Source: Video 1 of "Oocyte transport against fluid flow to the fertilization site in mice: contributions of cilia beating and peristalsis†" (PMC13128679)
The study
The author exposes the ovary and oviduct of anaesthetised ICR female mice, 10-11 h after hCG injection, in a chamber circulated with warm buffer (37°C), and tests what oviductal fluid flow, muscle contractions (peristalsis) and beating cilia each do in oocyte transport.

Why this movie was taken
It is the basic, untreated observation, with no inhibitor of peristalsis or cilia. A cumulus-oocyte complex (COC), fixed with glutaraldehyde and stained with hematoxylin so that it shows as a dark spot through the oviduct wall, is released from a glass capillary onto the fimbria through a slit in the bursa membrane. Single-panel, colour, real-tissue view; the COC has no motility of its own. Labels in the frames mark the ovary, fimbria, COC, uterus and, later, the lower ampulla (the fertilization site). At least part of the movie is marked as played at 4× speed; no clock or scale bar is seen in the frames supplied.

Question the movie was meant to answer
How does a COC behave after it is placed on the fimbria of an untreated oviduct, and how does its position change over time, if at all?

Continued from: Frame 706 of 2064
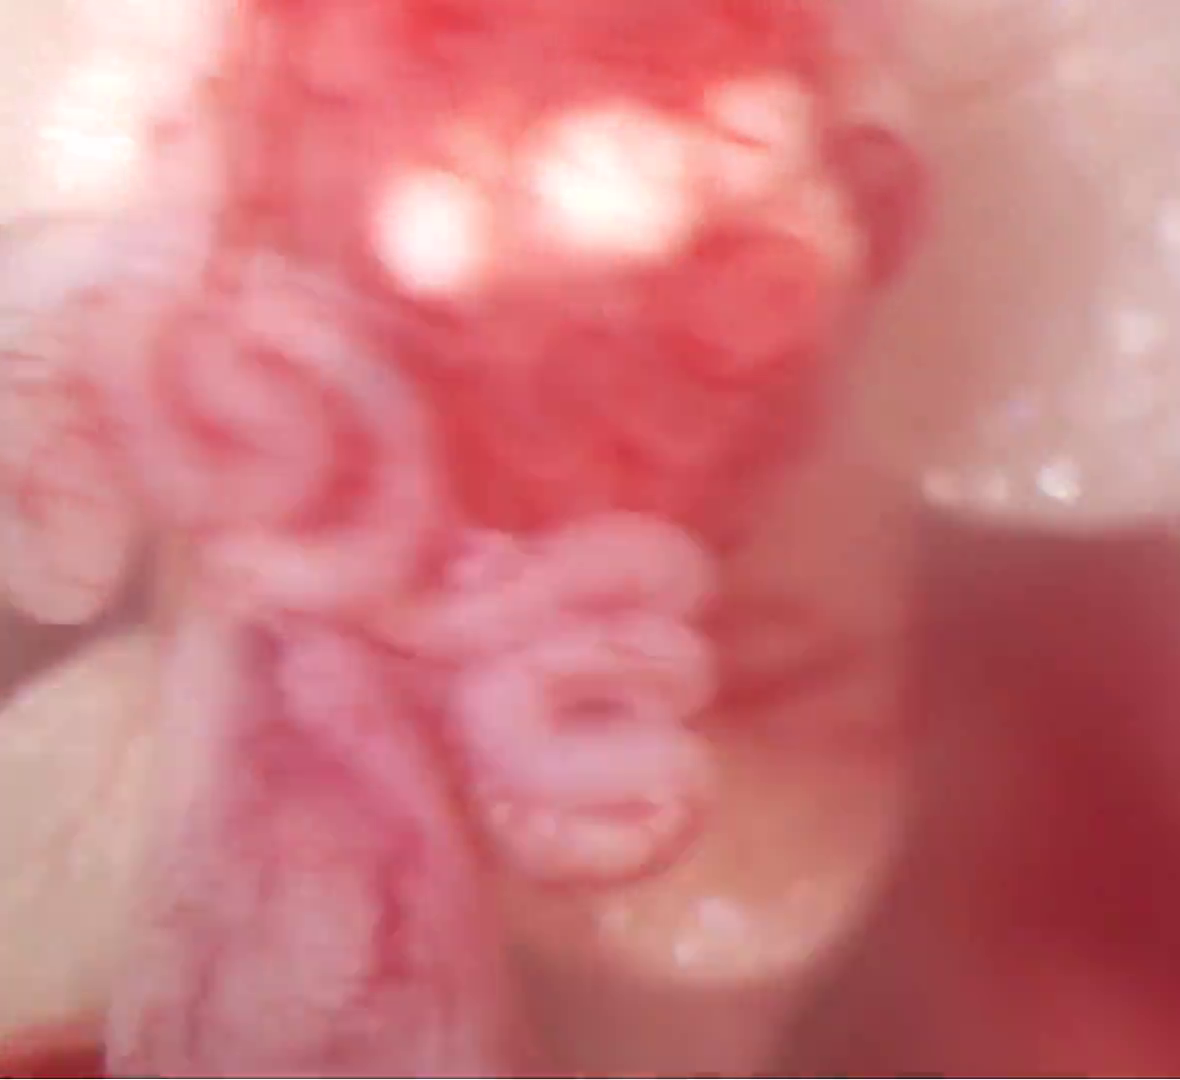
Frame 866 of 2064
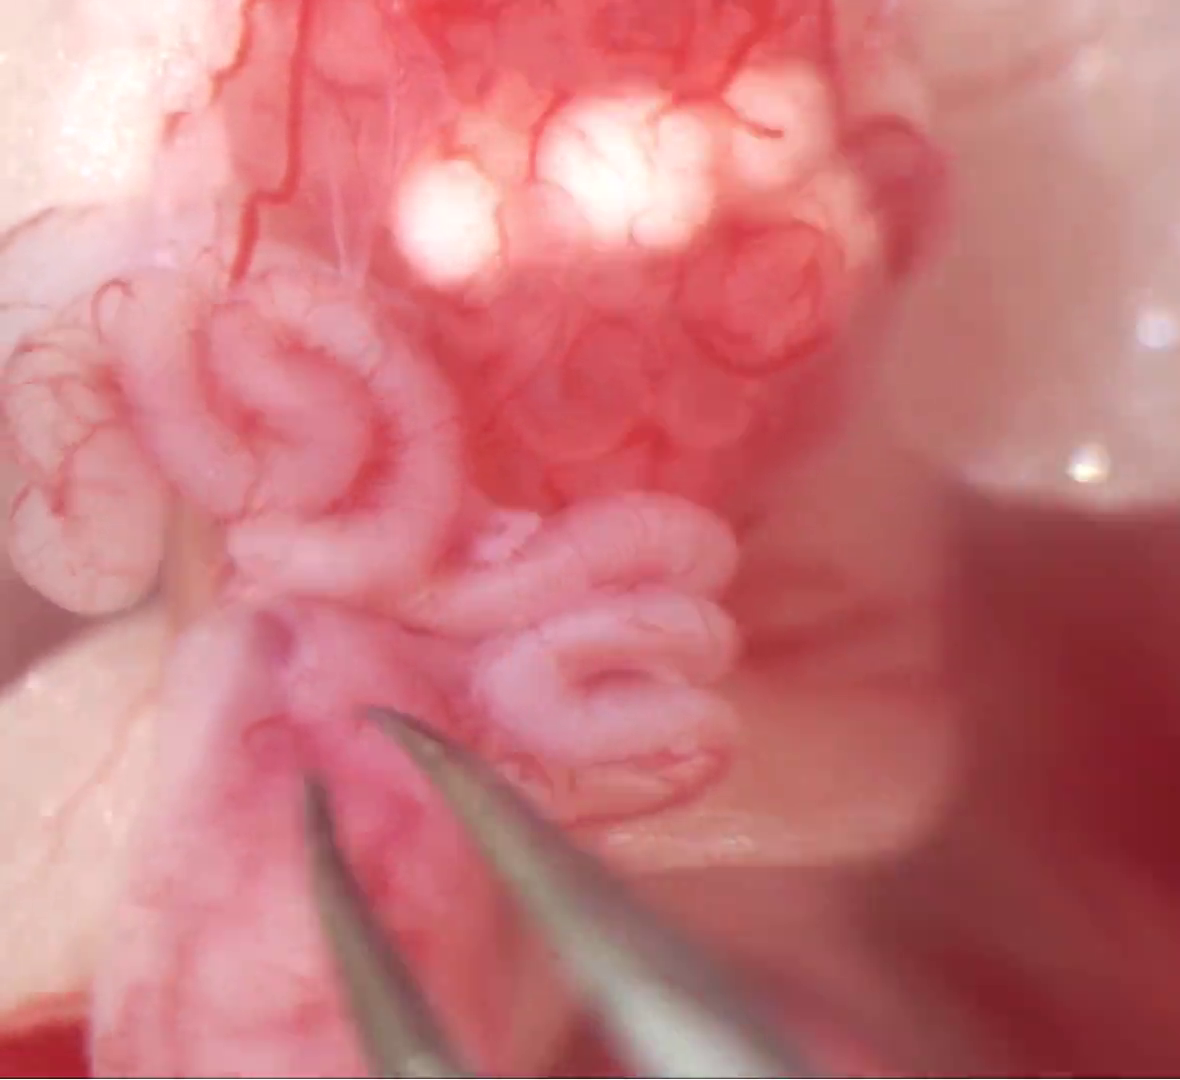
The fimbria probably takes the hidden COC further in during this interval, although the complex itself cannot be followed. The faint blue-grey shadow at the edge of the loop facing the ovary weakens steadily, to roughly three-fifths of its earlier strength, in views where the vessels on that loop are equally sharp. Defocus therefore does not explain the fading. A COC moving away from the fimbrial rim, beneath thicker overlying tissue, would give it; a small tilt of the loop could contribute. Ciliary pull is a likely cause but far too fine to resolve here.

The wall of the tube is mechanically quiet at this resolution. Once focus returns, the upper and lower coils stay in nearly the same arrangement and calibre for most of the interval, with no constriction passing between neighbouring loops. Small shifts carry ovary, coils and uterine horn together, so they are passive. Weak or brief contractions remain possible.

The late change is handling: forceps arrive over the uterine horn, and the lowest oviduct loops and tissue beneath them tilt, exposing a different vascular face. The rounded bulges on the ovary, probably large follicles, show no visible rupture.

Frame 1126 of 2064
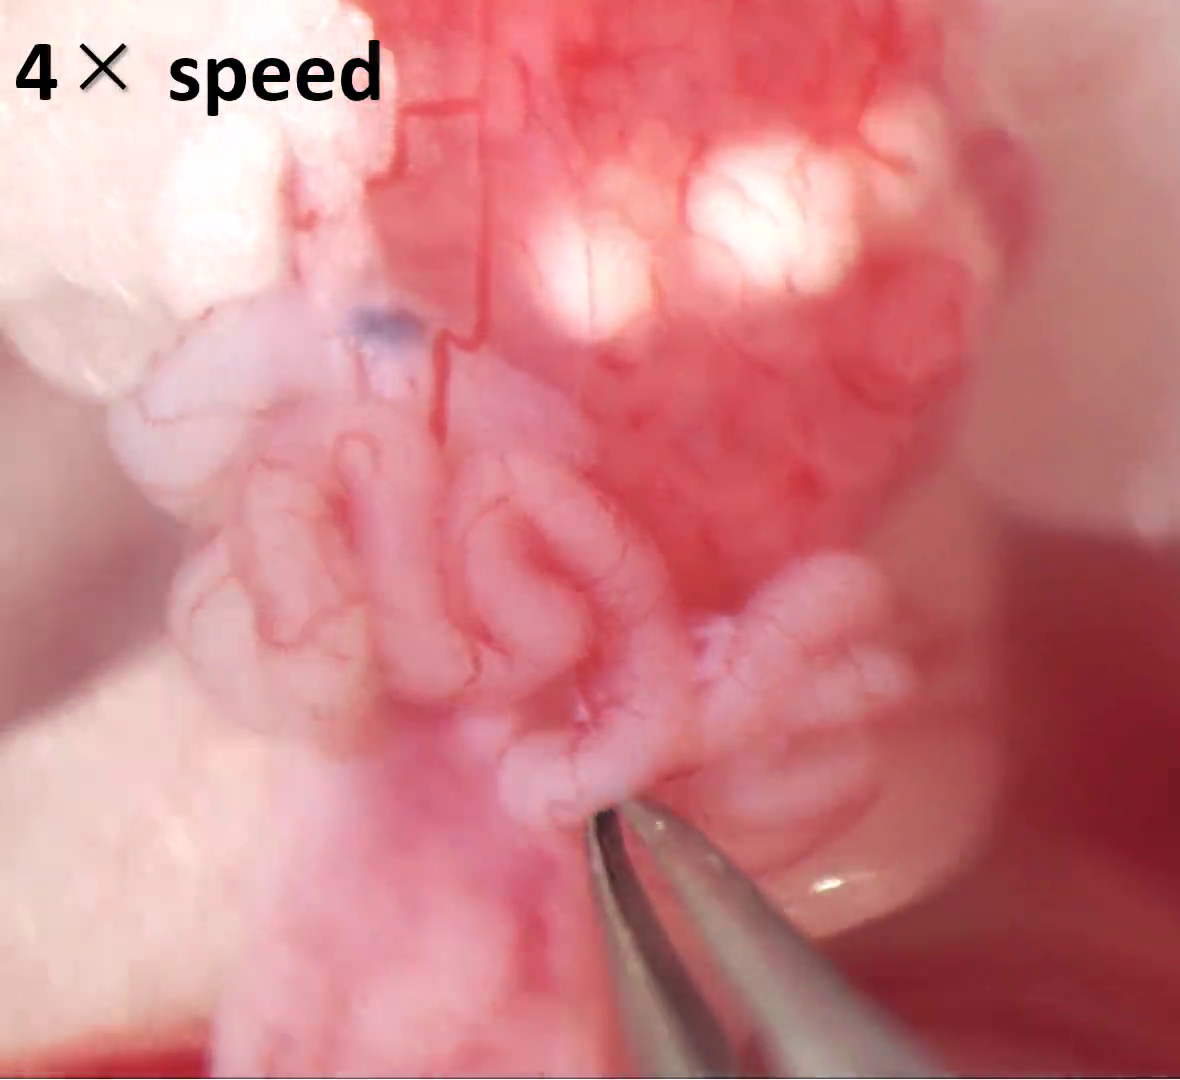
The fimbria has picked up the COC while it was out of view, and the oviduct now carries it inward. Forceps pull the covering loop away from the ovary and uncover the pale fimbria. The COC, which had been a dark mass protruding from the rim, is now a blurred blue-grey patch wholly behind fimbrial tissue, about two of its own lengths back from the free edge. No bare, dark part remains outside. It had therefore passed through the opening under the loop, before this view, at a moment the movie does not show.

With the loop still held, the COC shifts toward the junction with the broad, pale outer loop, probably the upper ampulla, and crosses from one side to the other of the nearby surface vessel. Ovary and coils drift together, but the COC's position changes relative to them, so passive drift alone does not explain it; tilt from the pull could contribute.

No travelling constriction accompanies the shift, so ciliary sweeping of the adhering matrix is a likely driver, though inward fluid flow is possible. The 4× label appears only after the COC is uncovered and is present for this shift, which is therefore slower than it looks.

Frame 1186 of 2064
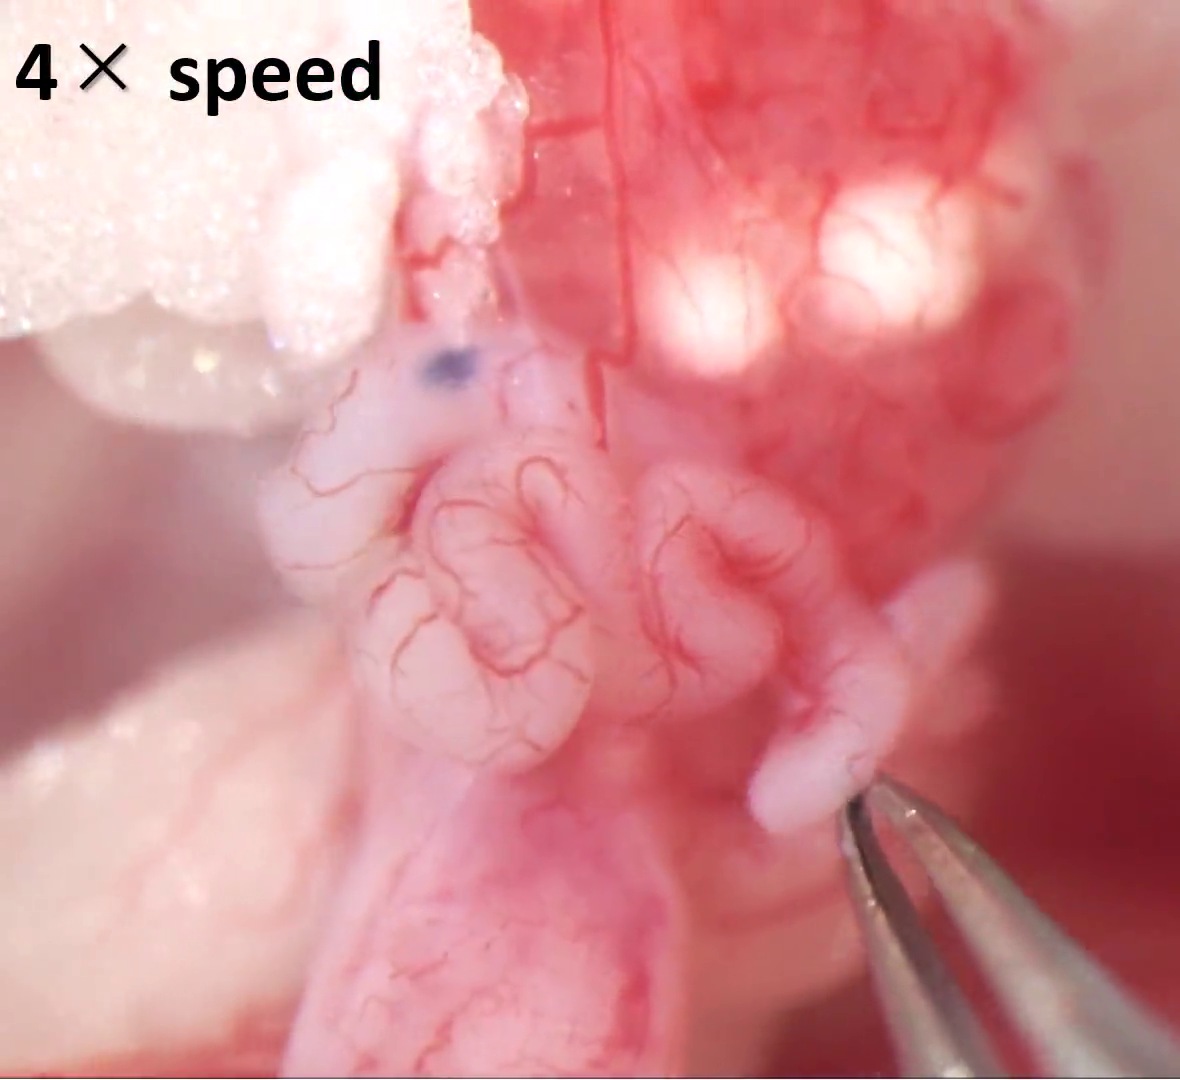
The oviduct carries the COC steadily inward, away from the fimbrial mouth and into the broad, pale outer loop, which is probably the upper ampulla. The whole tract is dragged and slightly turned while the forceps keep hold of another loop, but the COC lags behind that shared motion: its gap from the ovary-side surface vessel nearly doubles, while its distance to the far bend of the pale loop shrinks. Tilt may exaggerate the distance, but the drift builds up gradually, which strengthens the earlier reading of real transport.

The COC remains a compact, single mass, now probably seen through the thin ampullary wall. The pale loop keeps its calibre with no ring of constriction behind the complex, and there is no back-and-forth movement of the kind muscle waves often give. Ciliary sweeping of the cumulus matrix is therefore the likelier driver. Other work in mice reports luminal fluid moving toward the ovary, which would oppose this travel, but flow is not visible here.

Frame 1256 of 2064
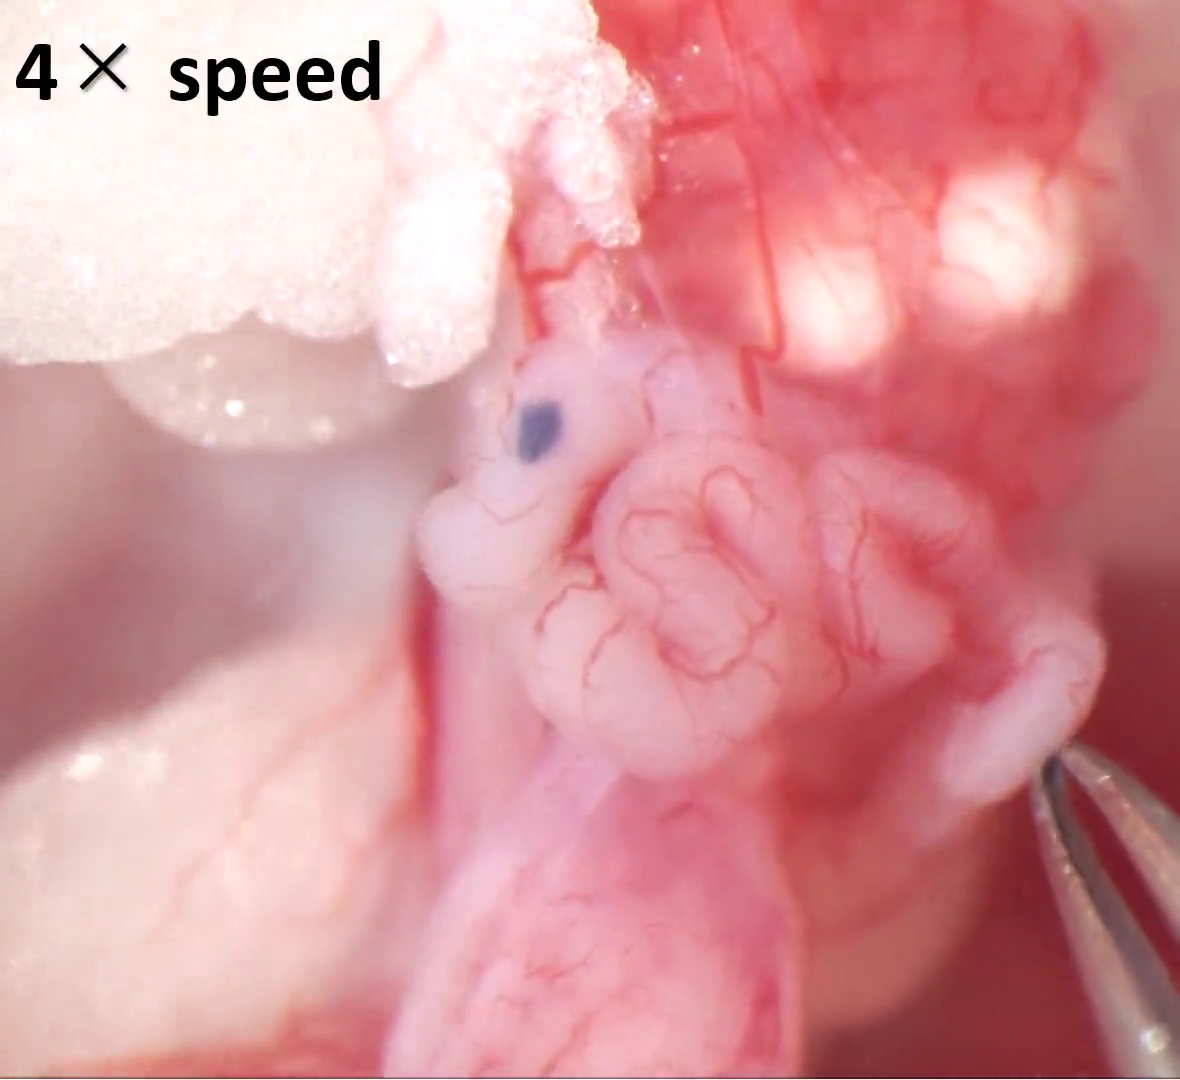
The oviduct keeps carrying the COC inward, now around the curve of the pale outer loop, probably the upper ampulla. The forceps are still dragging and turning the whole tract, yet the COC does not simply ride along: it falls further behind the ovary-side vessel and closes on the far bend of its own loop, with no clear backward step. Its long axis also swings from lying across the loop toward pointing along it, as if the complex turns with the lumen, although tissue rotation adds to this. It looks darker and crisper, probably from better focus or a position nearer the wall.

A shallow notch appears in the outer wall just ahead of the COC. A contraction is possible, but it forms as the loop is turned, so folding explains it at least as well, and a squeeze ahead would not push the complex forward. Steady ciliary sweeping remains the likelier driver, though the cilia themselves cannot be resolved.

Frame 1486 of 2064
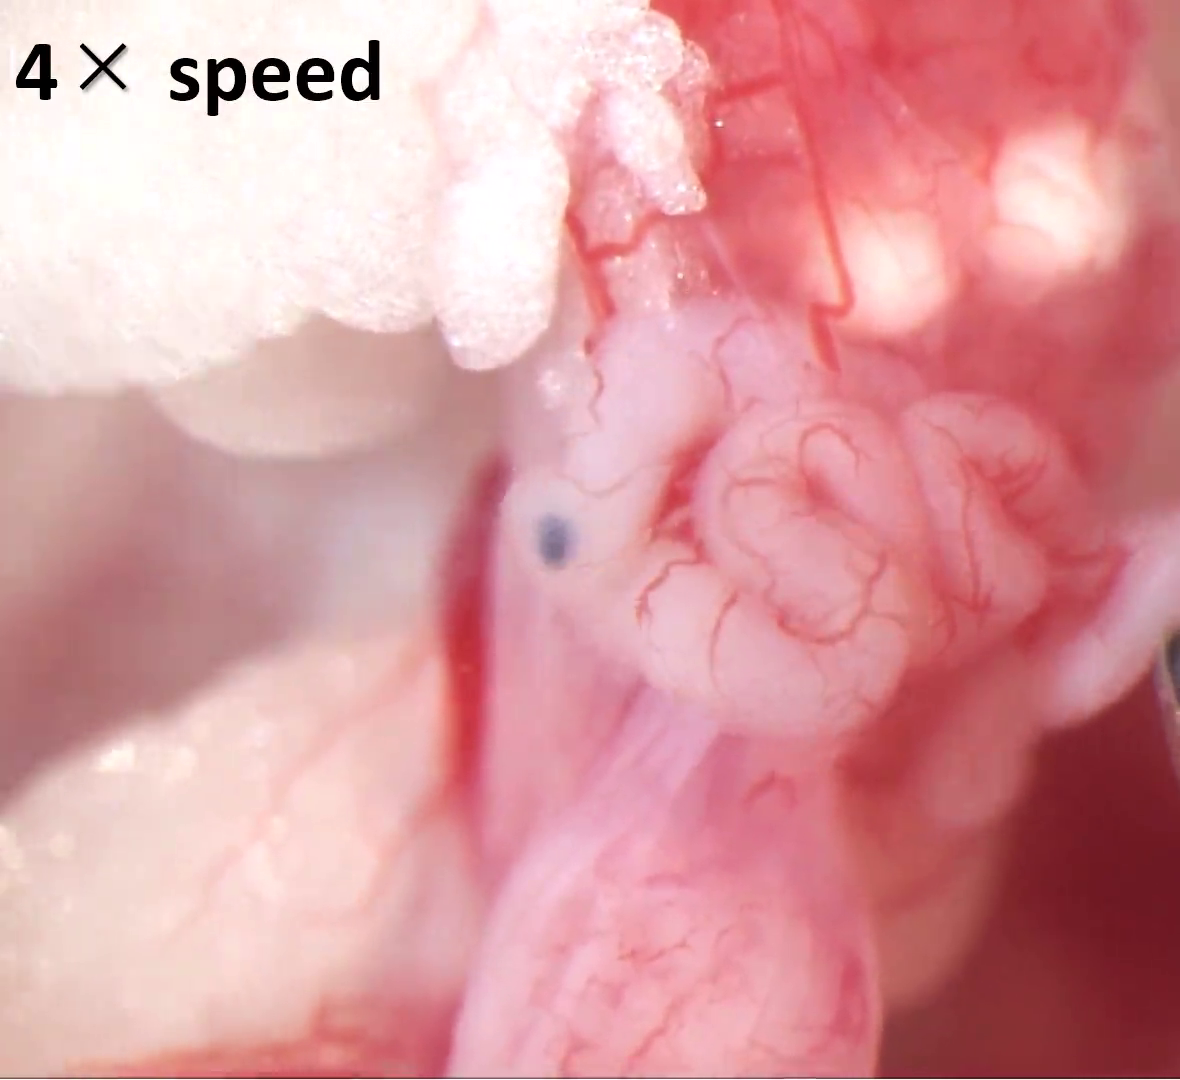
The oviduct carries the COC past the shallow notch and into the rounded far bend of the pale outer loop, probably still the ampulla. The COC crosses the fine vessel on the wall there and ends on its far side, so it has moved relative to its own loop. Meanwhile the forceps drag the coils the other way. Most of the advance comes early; progress then slows as the complex reaches the outer bend.

The COC stretches along the loop as it passes the notch, probably aligning with the lumen or its folds, then looks smaller, rounder and fainter. It is likely turning end-on and going deeper behind the wall rather than losing cumulus.

The notch lets the COC through and flattens as the loop turns, which favours a fold over a closing contraction. No constriction follows the complex and no backward step is apparent, so ciliary sweeping remains the likelier driver, though weak contractions or inward flow could contribute.

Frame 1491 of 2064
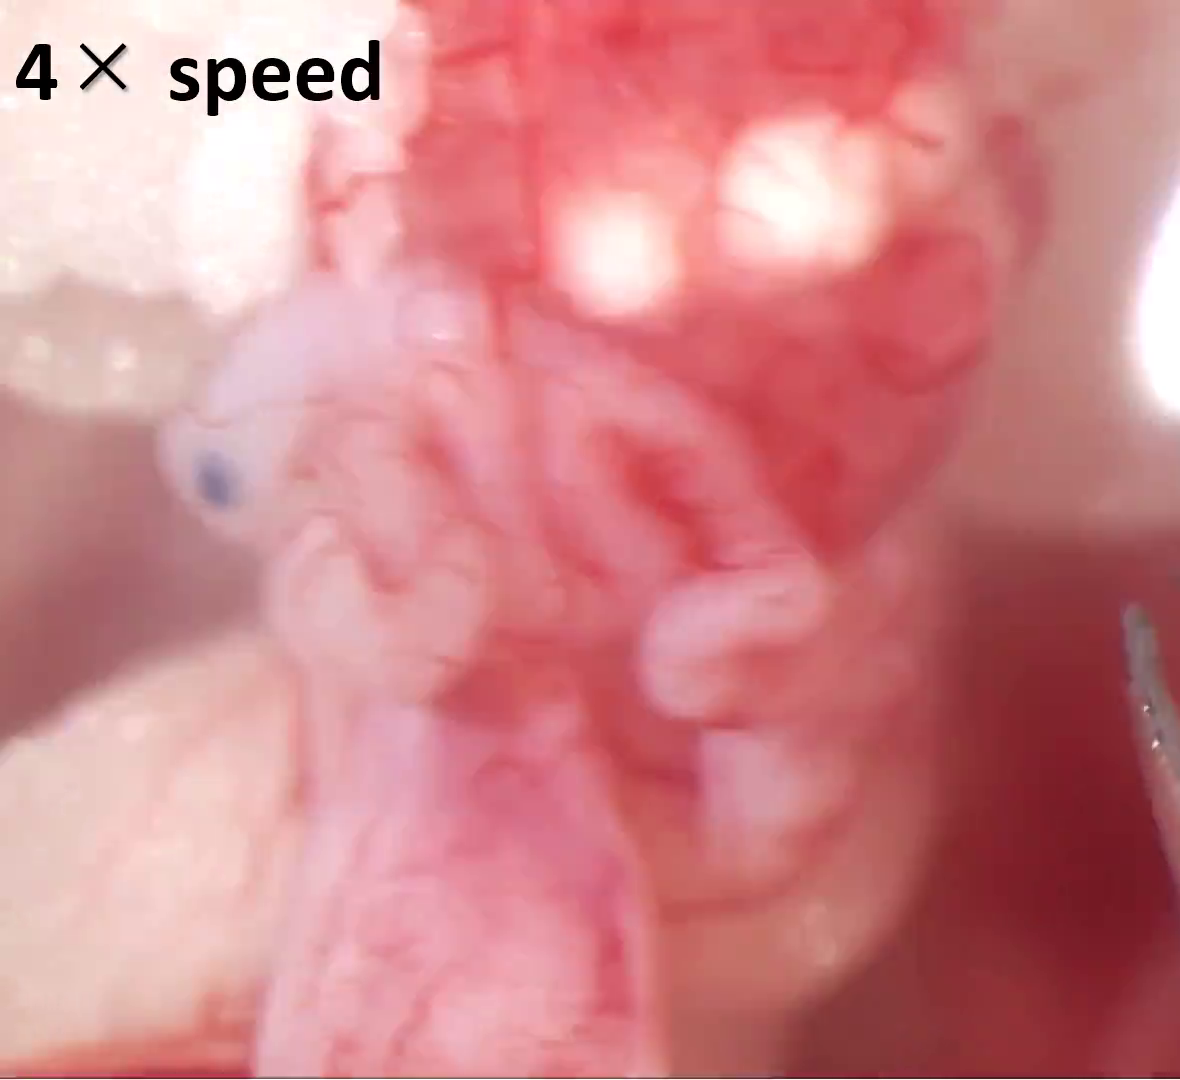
The oviduct keeps the COC in the rounded far bend of the pale outer loop, probably the ampulla, and shows no clear further transport. Ovary, coils and uterine horn take up a new orientation all at once, with no movement linking the two views. This is too abrupt for peristalsis and fits a cut in the recording or a very quick repositioning, so the real time elapsed is unknown, and the 4× label cannot be used to work out a speed across it.

The useful landmark is the fine wall vessel: the COC still lies just beyond it, on the side away from the fimbria. Any small advance is within what rotation of the loop could produce. The COC remains a single compact mass, slightly more elongated and darker, probably because the bend now faces the viewer differently.

The forceps tip stands clear of the coils, so the tissue has probably been released. The differently folded middle coils reflect turning on the mesosalpinx, and say nothing about ciliary or muscular drive.

